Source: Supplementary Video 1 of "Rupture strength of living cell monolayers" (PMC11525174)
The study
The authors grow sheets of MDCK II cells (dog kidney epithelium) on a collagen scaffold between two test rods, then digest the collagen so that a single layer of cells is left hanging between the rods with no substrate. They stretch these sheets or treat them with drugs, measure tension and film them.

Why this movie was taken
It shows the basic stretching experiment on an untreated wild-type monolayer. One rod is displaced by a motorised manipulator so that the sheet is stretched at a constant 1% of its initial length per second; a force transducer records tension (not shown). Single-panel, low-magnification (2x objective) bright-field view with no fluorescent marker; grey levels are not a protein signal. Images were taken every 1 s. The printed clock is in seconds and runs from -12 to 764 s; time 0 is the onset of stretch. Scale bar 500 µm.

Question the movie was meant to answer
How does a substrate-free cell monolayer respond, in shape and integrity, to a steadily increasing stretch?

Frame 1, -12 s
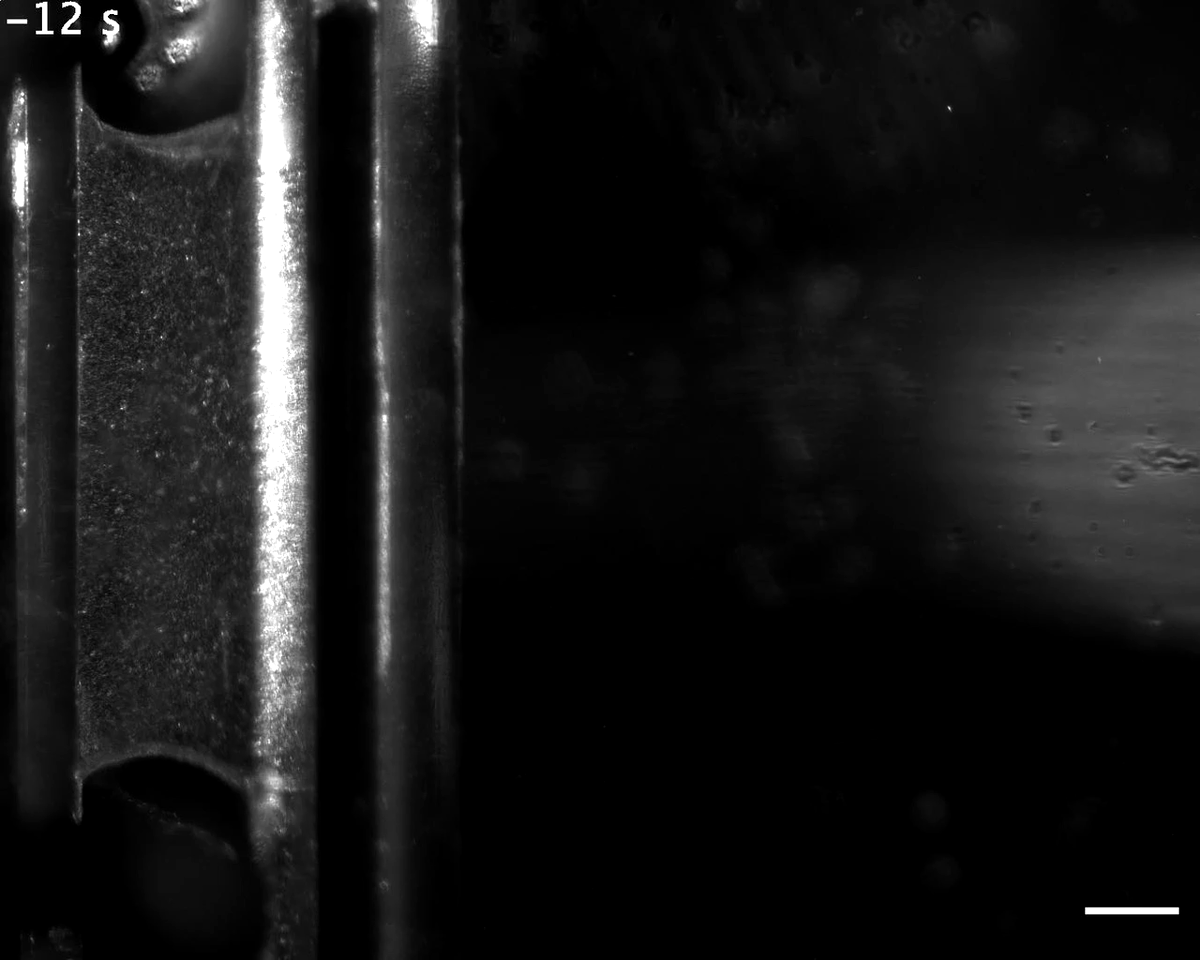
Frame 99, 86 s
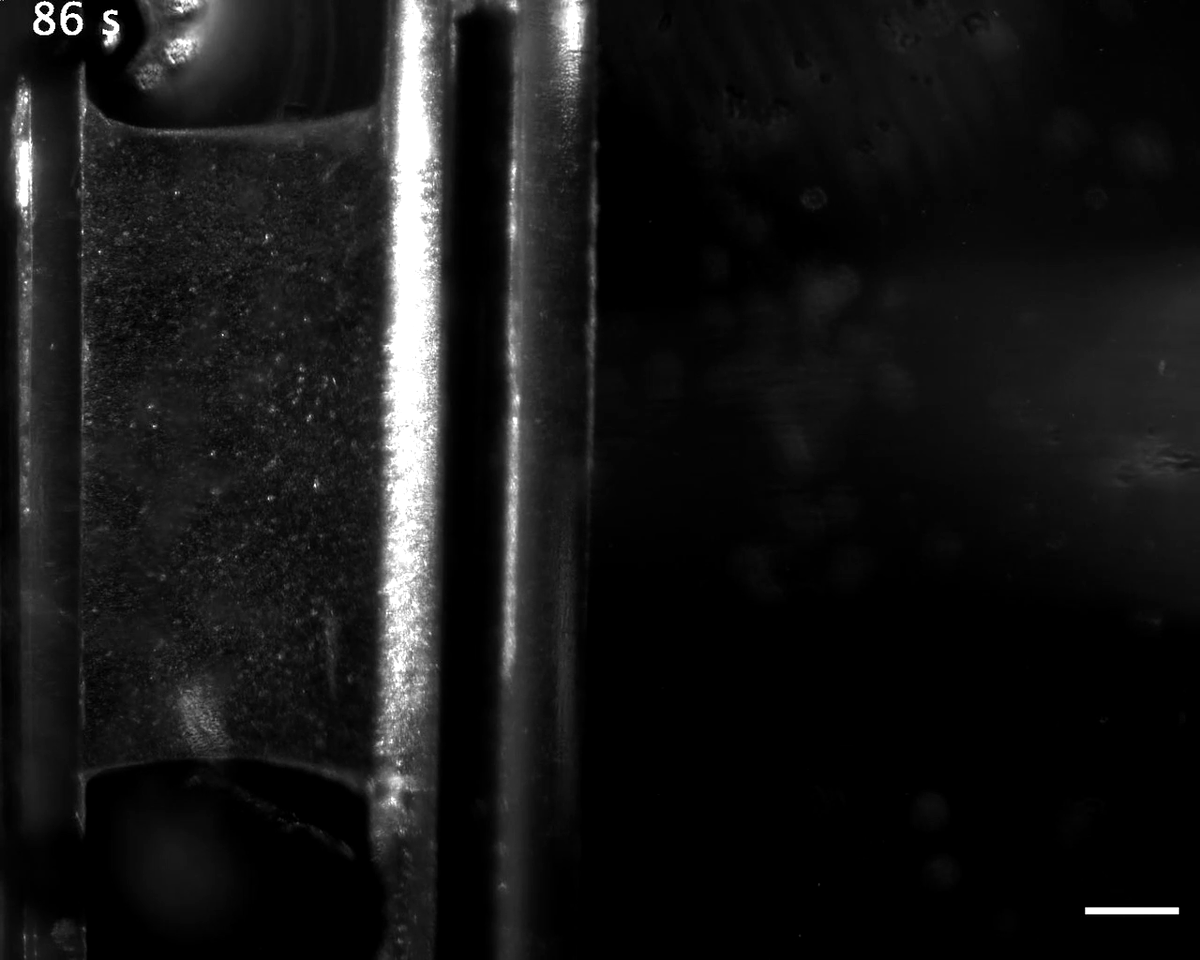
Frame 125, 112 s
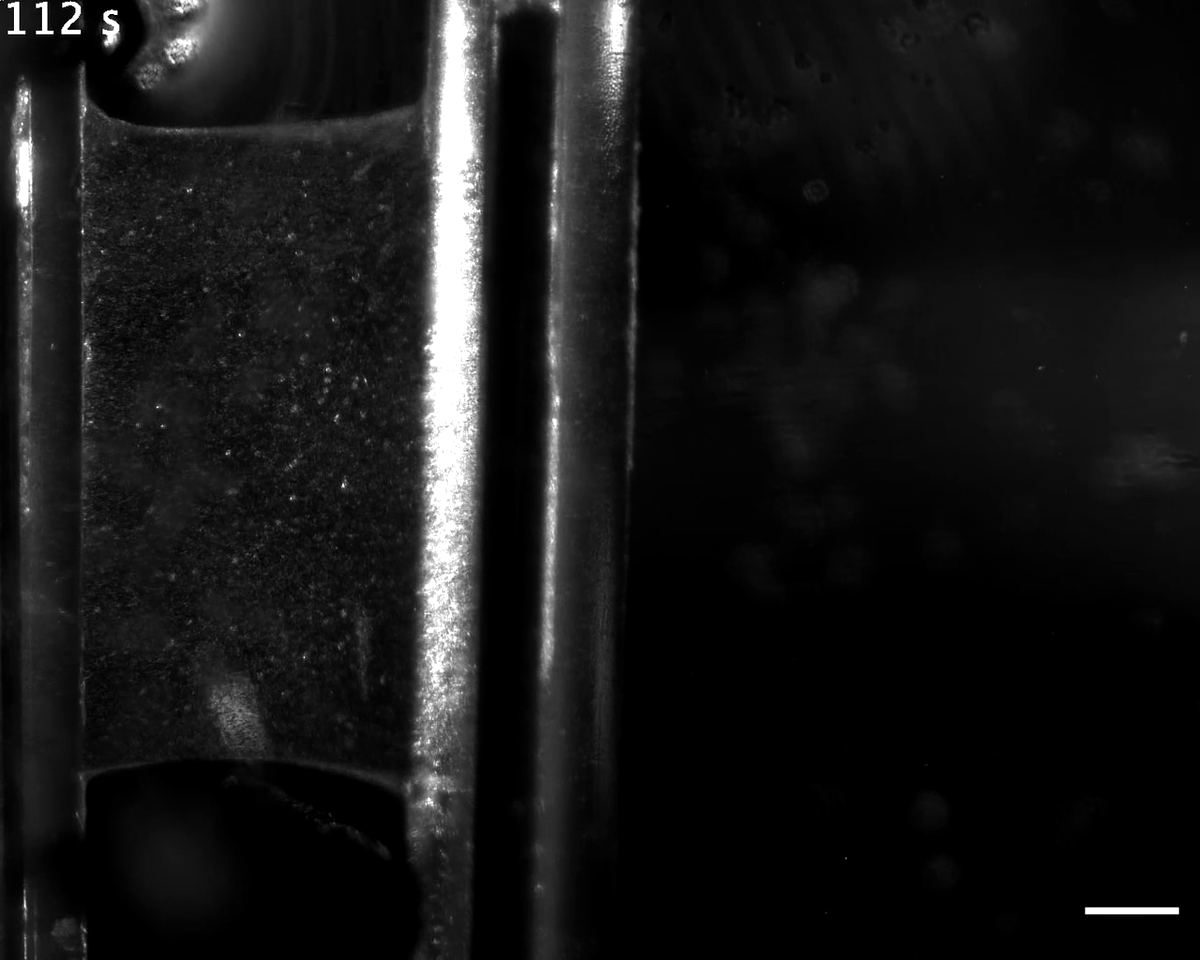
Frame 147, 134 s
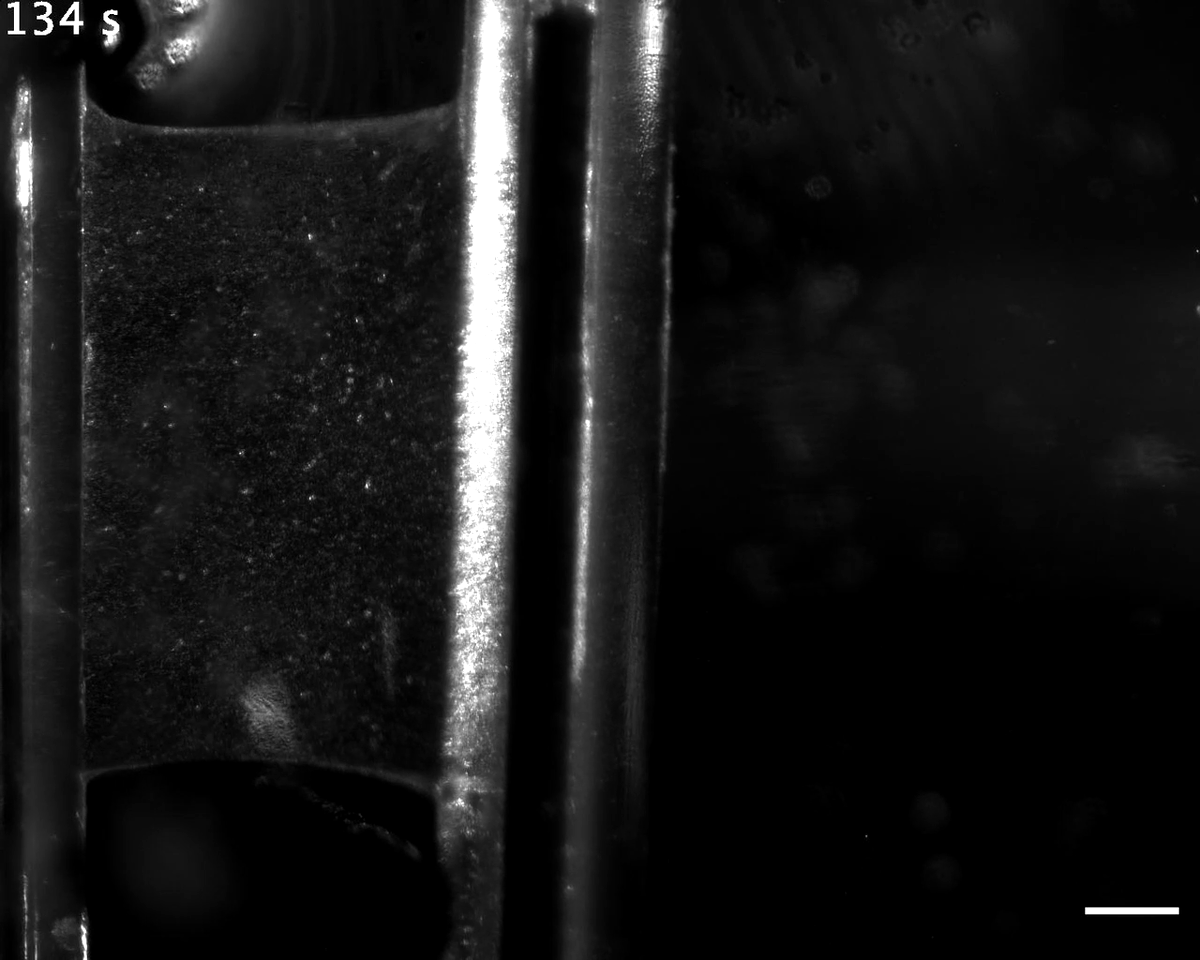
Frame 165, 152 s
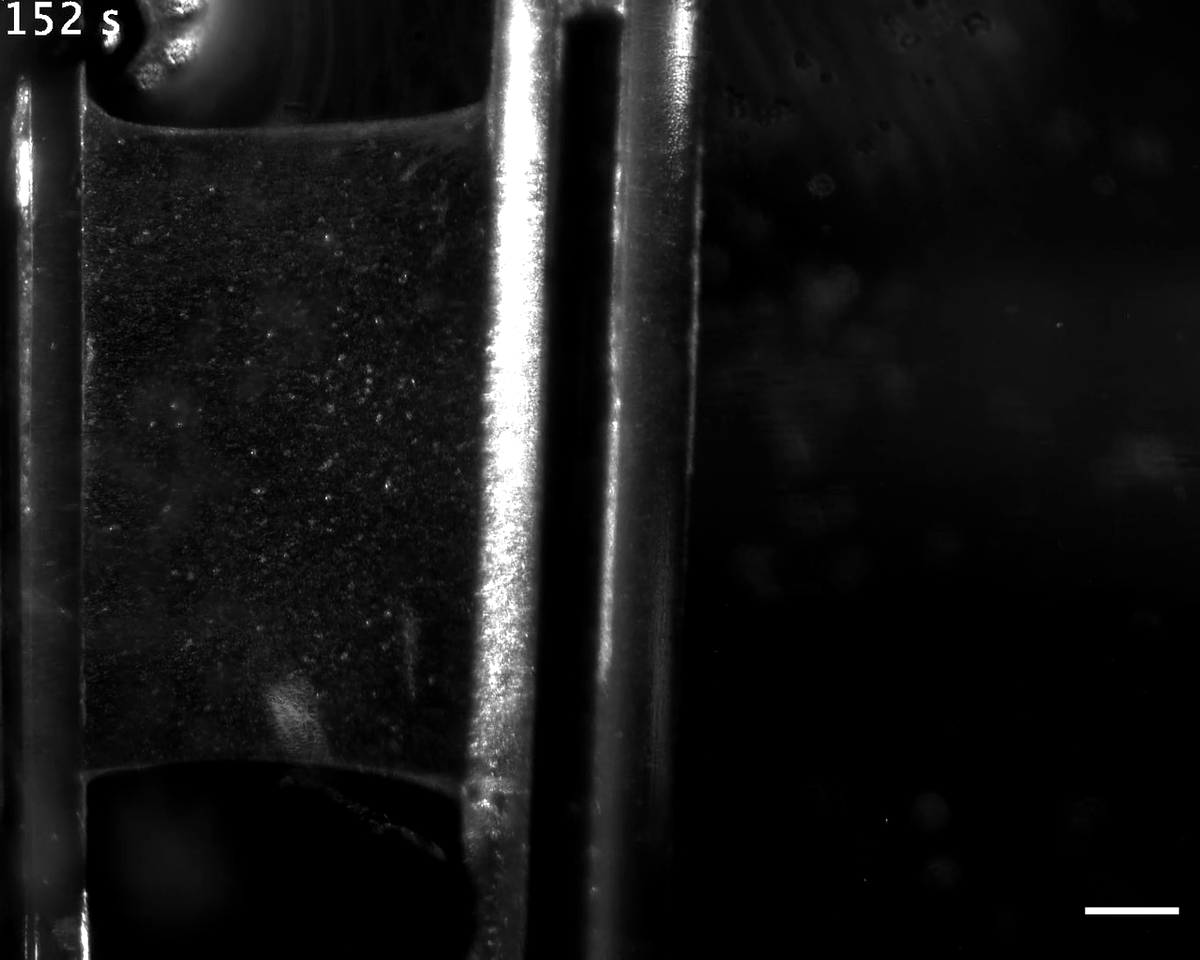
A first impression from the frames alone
The moving rod swings like a pendulum, so the margin that tears first was stretched more than the margin that survives. Seen in frames: the moving rod is nearly parallel to the stationary rod at -12 s but tilts steadily. By eye from the contact sheets it leans about 2-3 degrees at 152 s, 5-6 degrees near 304 s and 6-8 degrees near 470 s. Its end beside the first-torn margin leads, and the rod also shifts slightly along its own axis. Tilt and shift grow roughly with displacement, as for rotation about a pivot well outside the field. The notes treated the ramp as uniform across the width and missed this. Inference: cells near the first-torn margin probably received roughly 10-15% more displacement than those at the opposite margin, plus some shear. That could explain why one margin breaks first, why slippage is stronger on that side, and why the surviving bridge lies at the other margin. The side of first failure may then reflect loading geometry and not a weak patch of cells. The angles are rough estimates.

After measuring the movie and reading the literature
Swinging rod stretches one edge more
The rod that pulls the cell sheet swings instead of sliding straight (6 of 6 films), so in the film measured one free edge was stretched about 12% more than the other and tore first; whether the swing decides where sheets break was not tested, and the other films give mixed answers.

First, what is missing: no test here shows that the swing causes failure on one side. That needs a rod held parallel, a reversed hinge, or the authors' edge cracks sorted by side. Strain at the margins was measured in one movie of six.

What is seen is clear. A sheet is pulled evenly only if its two holders stay parallel, and these do not. The moving rod turns from about -0.5 to 7.3 degrees by 468 s while the stationary rod keeps its angle. Tilt grows in proportion to displacement, and the rod slides about 45 px along its own axis, as rotation about a pivot some 5200-5400 px away predicts. The swing appears in 6 of 6 ramp movies with the same end leading.

In the main movie the free margins feel it. By 288 s the leading margin had grown 3.37-fold and the other 3.12-fold, and the leading one was ahead at all six later time points. Specks inside the sheet agree early: strain rate is 1.21 times higher on the leading side in the first 100 s and 1.08 times in the next 100 s. After 200 s they point the other way (0.775), but the tracker then under-reads motion. A filtered whole-ramp sum leaves a small, uneven difference, 1.161 against 1.111.

Where sheets fail is mixed. The first visible break is in the leading half in 4 of 6 movies: main, DMSO, blebbistatin and NS-shRNA. DSP-shRNA breaks first at a trailing-corner tab, though its main tear starts at the leading margin. K14-R125C peels along the rod. In K14-R125C and NS-shRNA the leading margin is the last bridge, opposite to the prediction. Four of five, leaving out the central case, gives p=0.38, across different treatments. The leading end is always the same end of the device, so other end-effects cannot be separated. In the main movie the rim parts beside a bright, apparently folded band, which suggests a local flaw. I infer that the swing may add a modest bias (about 40% likely here) and that flaws choose the site.

The source paper draws the tilt in Fig. 1b and shows it in Fig. 1c. It gives one strain per sheet, cites quasi-uniform strain, and counts edge against bulk cracks without saying which edge. Figs 2-6, most Extended Data figures and the cited device papers were not opened. The result is an ordinary property of a swinging puller, with one use: a single strain value hid a difference of about 12% between the margins of this sheet.

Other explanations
These can act together, so likelihoods need not sum to 1.
1) A local rim flaw set the site. For: the rim parts at the end of a bright, apparently folded band that retracts; DSP-shRNA and blebbistatin nicks are at tabs and corners. Against: does not by itself explain 4 of 6 in the leading half. ~50%.
2) Another end-to-end difference of the device (image-top hardware, rod end, margin shape). For: the leading end is image-top in 6 of 6 movies, so it is confounded with the swing. Against: no direct evidence. ~25%.
3) Chance. For: 4 of 5, p=0.38. Against: main tear 5 of 5, p=0.06. ~25%.
4) Swing alone. For: leading margin more strained at 6 of 6 time points. Against: the contrary movies above. ~10%.
5) Camera rotation or drift as the source of the tilt. Against: the stationary rod holds its angle in the same frames. <1%.

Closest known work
PMC11525174 (source; opened): the nearest paper I opened, and the only one. Same: tilt of the moving rod, drawn in Fig. 1b and visible in Fig. 1c; edge cracks common. Different: one strain value per sheet, no cross-width gradient, no leading/trailing count. Left as new: the measured size of the tilt and of the margin strain difference (1 movie), and the side tally (6 movies). The cited device papers (refs 12, 13, 29) were not read and may already describe the rotation; PMC3479491, tried from memory and possibly not the right paper, is not in the open collection. PMC13370384 (not opened, abstract opening): rupture of MDCK contacts in stretched islands; different loading. PMC11525953 (not opened, abstract opening): microstructure and fracture site in a colloid monolayer. That grip misalignment strains one edge more is general engineering knowledge, not checked here.

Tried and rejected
Camera rotation (stationary rod constant). Speck strain after about 200 s (tracker under-reads). First arc trace jumped on bright debris; replaced by robust cubic fits. Two earlier tilt scripts for the other movies failed or mixed rod edges (they gave radii of 2947-5744 px); replaced by a check, where 28/43 (K14-R125C) and 30/47 (DMSO) frames were usable. Stronger slippage on the leading side: not tested. Calyculin and latrunculin ramps not opened (movie limit).

